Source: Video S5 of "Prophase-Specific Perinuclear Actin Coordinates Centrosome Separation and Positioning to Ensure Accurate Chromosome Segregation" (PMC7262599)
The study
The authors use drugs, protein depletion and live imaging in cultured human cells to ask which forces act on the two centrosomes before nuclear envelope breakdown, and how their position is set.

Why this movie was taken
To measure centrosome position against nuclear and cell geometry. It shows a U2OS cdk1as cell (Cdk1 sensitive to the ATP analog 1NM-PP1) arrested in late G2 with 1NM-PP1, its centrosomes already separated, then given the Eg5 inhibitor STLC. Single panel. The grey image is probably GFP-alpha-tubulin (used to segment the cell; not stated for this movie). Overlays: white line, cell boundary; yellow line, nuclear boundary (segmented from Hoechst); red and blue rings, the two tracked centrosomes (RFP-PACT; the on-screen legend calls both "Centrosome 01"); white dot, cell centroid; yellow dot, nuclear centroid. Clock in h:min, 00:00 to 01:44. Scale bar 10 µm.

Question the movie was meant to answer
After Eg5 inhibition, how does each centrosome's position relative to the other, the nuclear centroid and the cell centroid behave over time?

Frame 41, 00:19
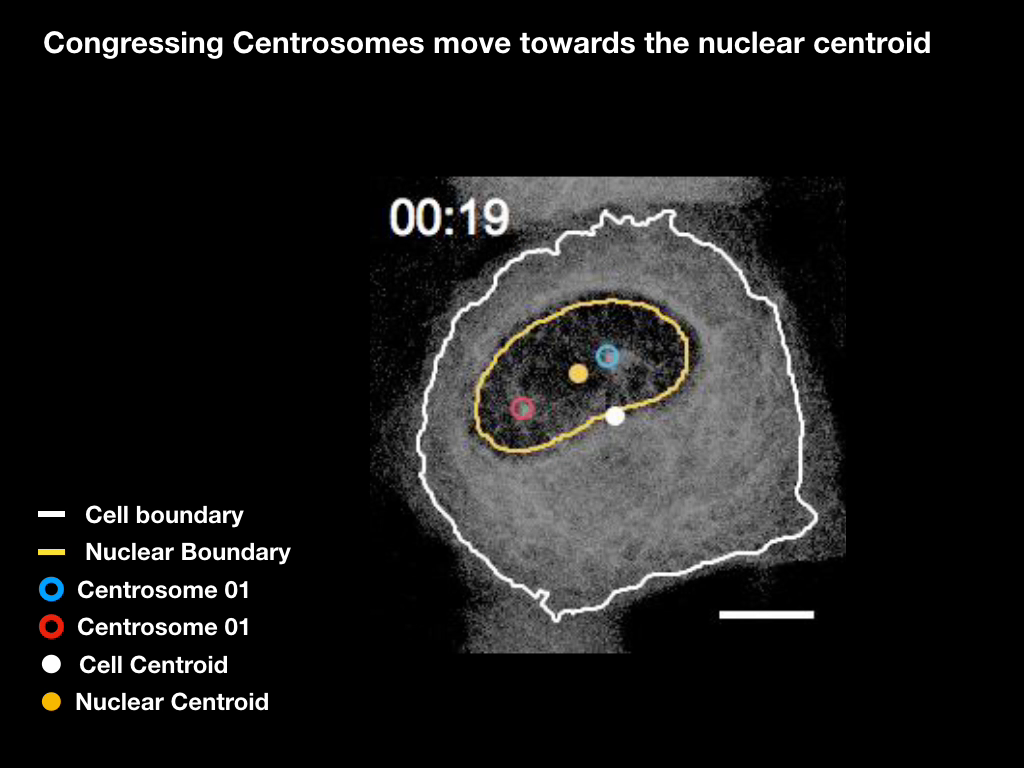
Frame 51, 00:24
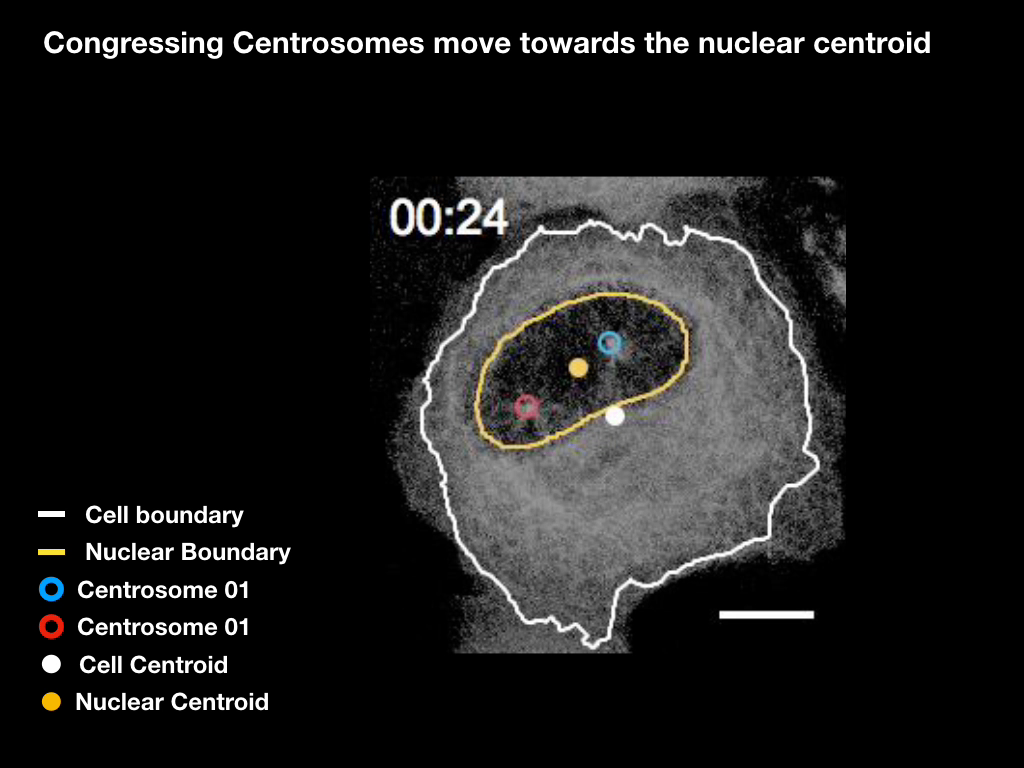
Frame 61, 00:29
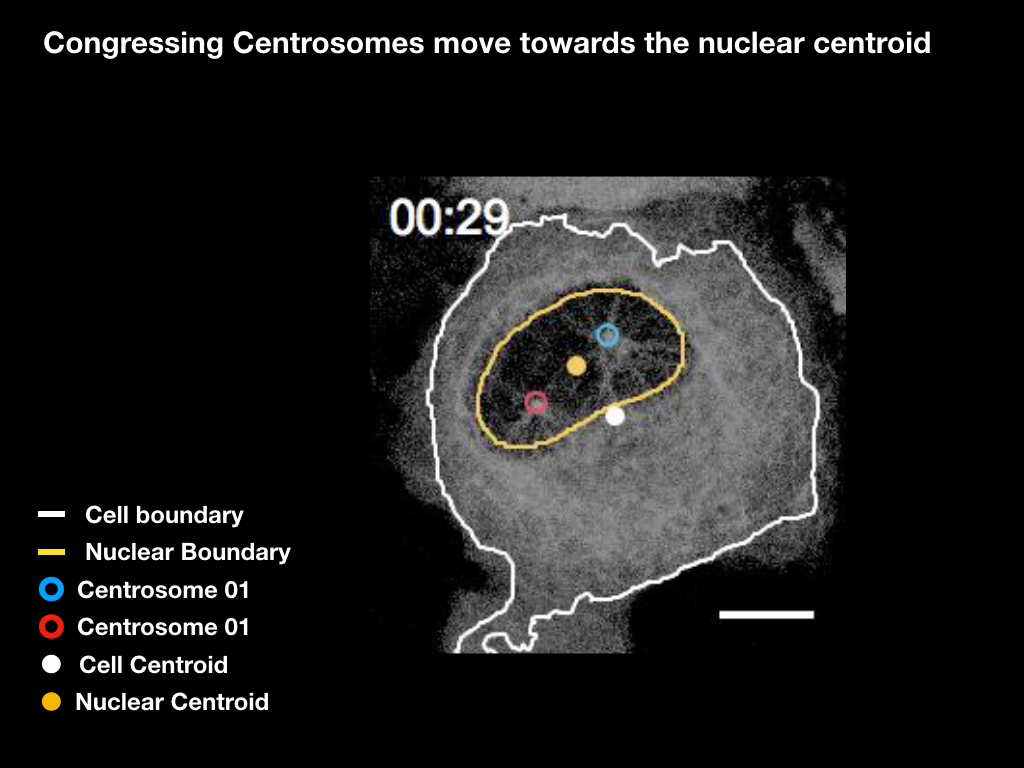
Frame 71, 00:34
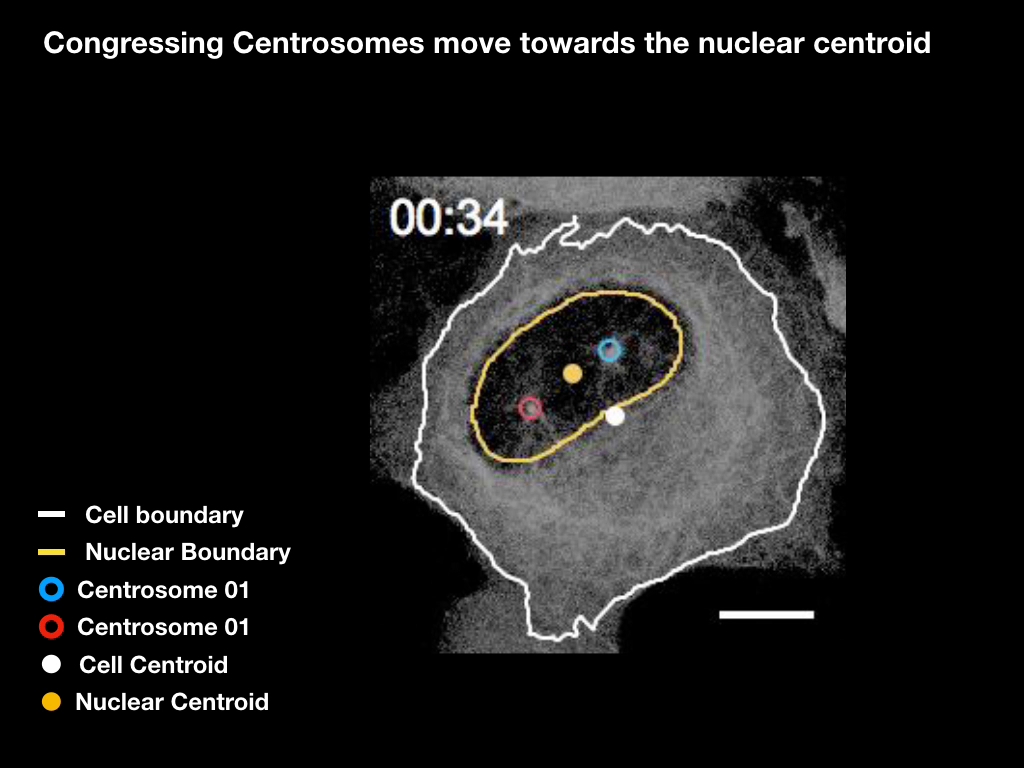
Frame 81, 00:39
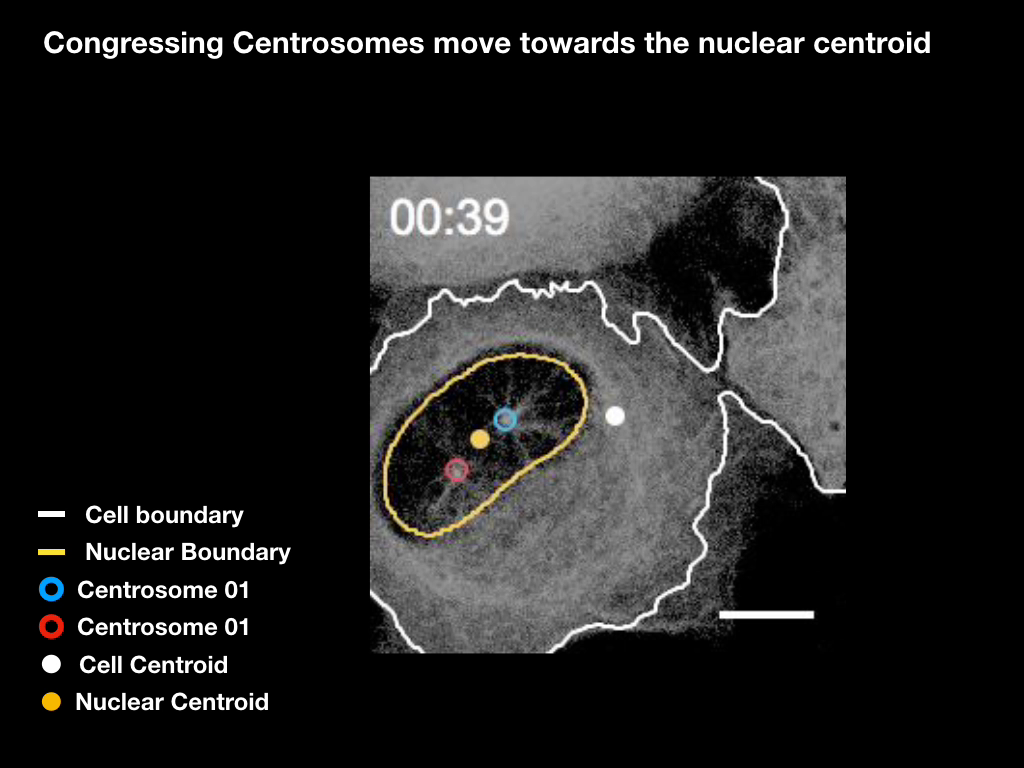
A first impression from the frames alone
Before the final collapse, almost all lost separation comes from one centrosome; the pair's midpoint drifts across the nuclear centroid. Seen, from estimates off the overlay rings: between 00:00 and 00:49 the original outer centrosome goes from about 7.5 to 4 µm from the nuclear centroid, mostly from 00:19 on and along the nuclear length. The original inner one goes from about 4.4 to 5.4 µm, so it ends slightly farther out. The midpoint therefore does not stay put. It starts about 1.5 µm on the outer centrosome's side, passes within about 0.6 µm of the centroid around 00:29–00:39, and lies about 1 µm on the other side by 00:44. The notes only say that the midpoint stayed within 2 µm, which hides this drift of roughly 2.5 µm. Inference: equal asters attracting each other should leave the midpoint still, so simple symmetric attraction does not describe this phase. The more eccentric centrosome moving first fits a distance-dependent nuclear centring force. Unequal anchorage or aster size, for example between mother and daughter centrosomes, would fit too. The overshoot past the centroid argues against pure centring.

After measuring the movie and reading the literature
One centrosome does most of the early approach
After the motor that holds the two centrosomes apart is blocked, one centrosome in this one cell travels inward under the nucleus while the other jitters in place, as the paper itself plots and states.

When Eg5 is inhibited in these G2-arrested cells, separated centrosomes come back together under the nucleus. In this one cell they do not share the early work, as the first reader saw. The outer centrosome goes from 7.7 to 4.2 µm from the nuclear centroid by 49 min, while the inner goes from 4.1 to 5.3 µm. Their midpoint slides 2.6 µm along the nuclear long axis and crosses the centroid between 39 and 44 min.

What speaks against it comes first. With ten steps, the midpoint drift is only p = 0.06 against a sign-flipped random walk, and the inner centrosome's outward shift is within its own jitter. Net separation fell only 2.5 µm by 49 min; most was lost afterwards, when both moved. Midpoint crossing recurs in none of three other STLC cells.

The asymmetry is nevertheless not an obvious artefact. Centroid error is at most 0.33 µm, and with crops registered to their surroundings the outer centrosome moved 4.25 µm, the inner 0.86 and the nucleus 1.8. Depth is untested.

Across the three cells that can be judged, two are asymmetric. In mmc4 left one centrosome moves about 8 and the other about 3 µm, from similar starting distances, and the midpoint seems to leave the centre (rough outline). In mmc4 right both move about equally. mmc7 starts too close.

Equal attraction with equal drag therefore describes the early phase of this cell poorly, though noise is not strictly excluded. Distance-dependent centring does not explain why the inner centrosome, 4-5 µm off centre, waits 50 min, and starting distance predicts the mover in one of two asymmetric cells. Overshoot is no argument against centring, because only the midpoint overshoots. Mother-daughter identity failed the paper's own test. I favour unequal, perhaps fluctuating, mobility or coupling; that cause is inference, since nothing here measures force on each aster.

None of this is new. Figure 4B plots these traces, with the crossing between 40 and 45 min. The video legend points out the difference in movement, and the text reports asymmetric congression unrelated to centrosome age. Figures 2, 5 and 6 add no per-centrosome midpoint track. Only the signed midpoint is left, and it can be read from Figure 4B. A possible single-mover phase followed by mutual convergence was checked in two other cells and neither showed it.

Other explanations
1) Distance-dependent nuclear centring, the farther centrosome pulled harder (about 15% as main cause here). Tests needed: does the farther one move more across cells? For: it does in this cell; Fig 4C has C1 farther than C2 30 min before contact (6.44 and 2.60 µm, n = 40), though C1/C2 may be ordered by definition. Against: blue, 4-5 µm off centre, does not approach for 50 min. In mmc4 left, start distances along x are similar (about 7 µm each) but movement is about 8 and 3 µm, and the midpoint goes from about 0 to about 2 µm off centre (only frames where the right nuclear edge was found consistently, so weak). Count of cells where starting distance predicts the mover: 1 of 2 judged asymmetric cells.
2) Mother/daughter identity (about 5%). Test exists in the paper and came out against it: Fig S1C. Identities in this cell are unknown.
3) Equal attraction with equal drag plus noise (about 8%). Against: 2.6 µm midpoint drift. For: drift is only p = 0.06, and mmc4 right looks like this, its midpoint wandering within 3 µm without sustained drift. Attraction with unequal drag falls under the best reading.
4) Segmentation, drift or rotation artefact (about 2%): centroid error at most 0.33 µm, registered frame agrees; a depth effect is not excluded.
The reader's claim that overshoot argues against centring is weak: only the midpoint overshoots, and unequal mobility with centring gives the same crossing.

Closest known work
Nearest: PMC7262599 (source, opened): same cell, same distances plotted, asymmetry stated, age tested. Left over as new: only the signed midpoint trace, derivable from Fig 4B. PMC10791920 (passages read): LINC and envelope dynein guide prophase centrosomes to the short nuclear axis; positioning during separation, not Eg5-inhibited congression. PMC9597181 (review, passages read): KIFC3 pulls centrosomes together against Eg5; no unequal movement in such cells in the passages read. PMC7348834 (review, passages read): aster centring forces; no matching two-centrosome result in the passages read.

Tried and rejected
Overlay segmentations in checks failed, and a check mistook the dot in several frames; replaced by a ray-traced outline with checked dots. Nuclear ellipses failed for mmc4 left (inlier fraction 0.35-0.67, and early peaks wrong), so those values are unused; edge profiles are used, whose right edge still jumps in some frames. Peaks for mmc4 right in a check fell on the scale bar; redone in a check. mmc7 starts at 4.7 µm separation and reaches about 2 µm in 20 min; too short to judge. Two-phase idea: 0 of 2 other cells. Tests that could not be run: 3D tracks, raw RFP-PACT, age of each centrosome in this cell, many-cell midpoint tracks, an equal-attraction simulation with measured noise.

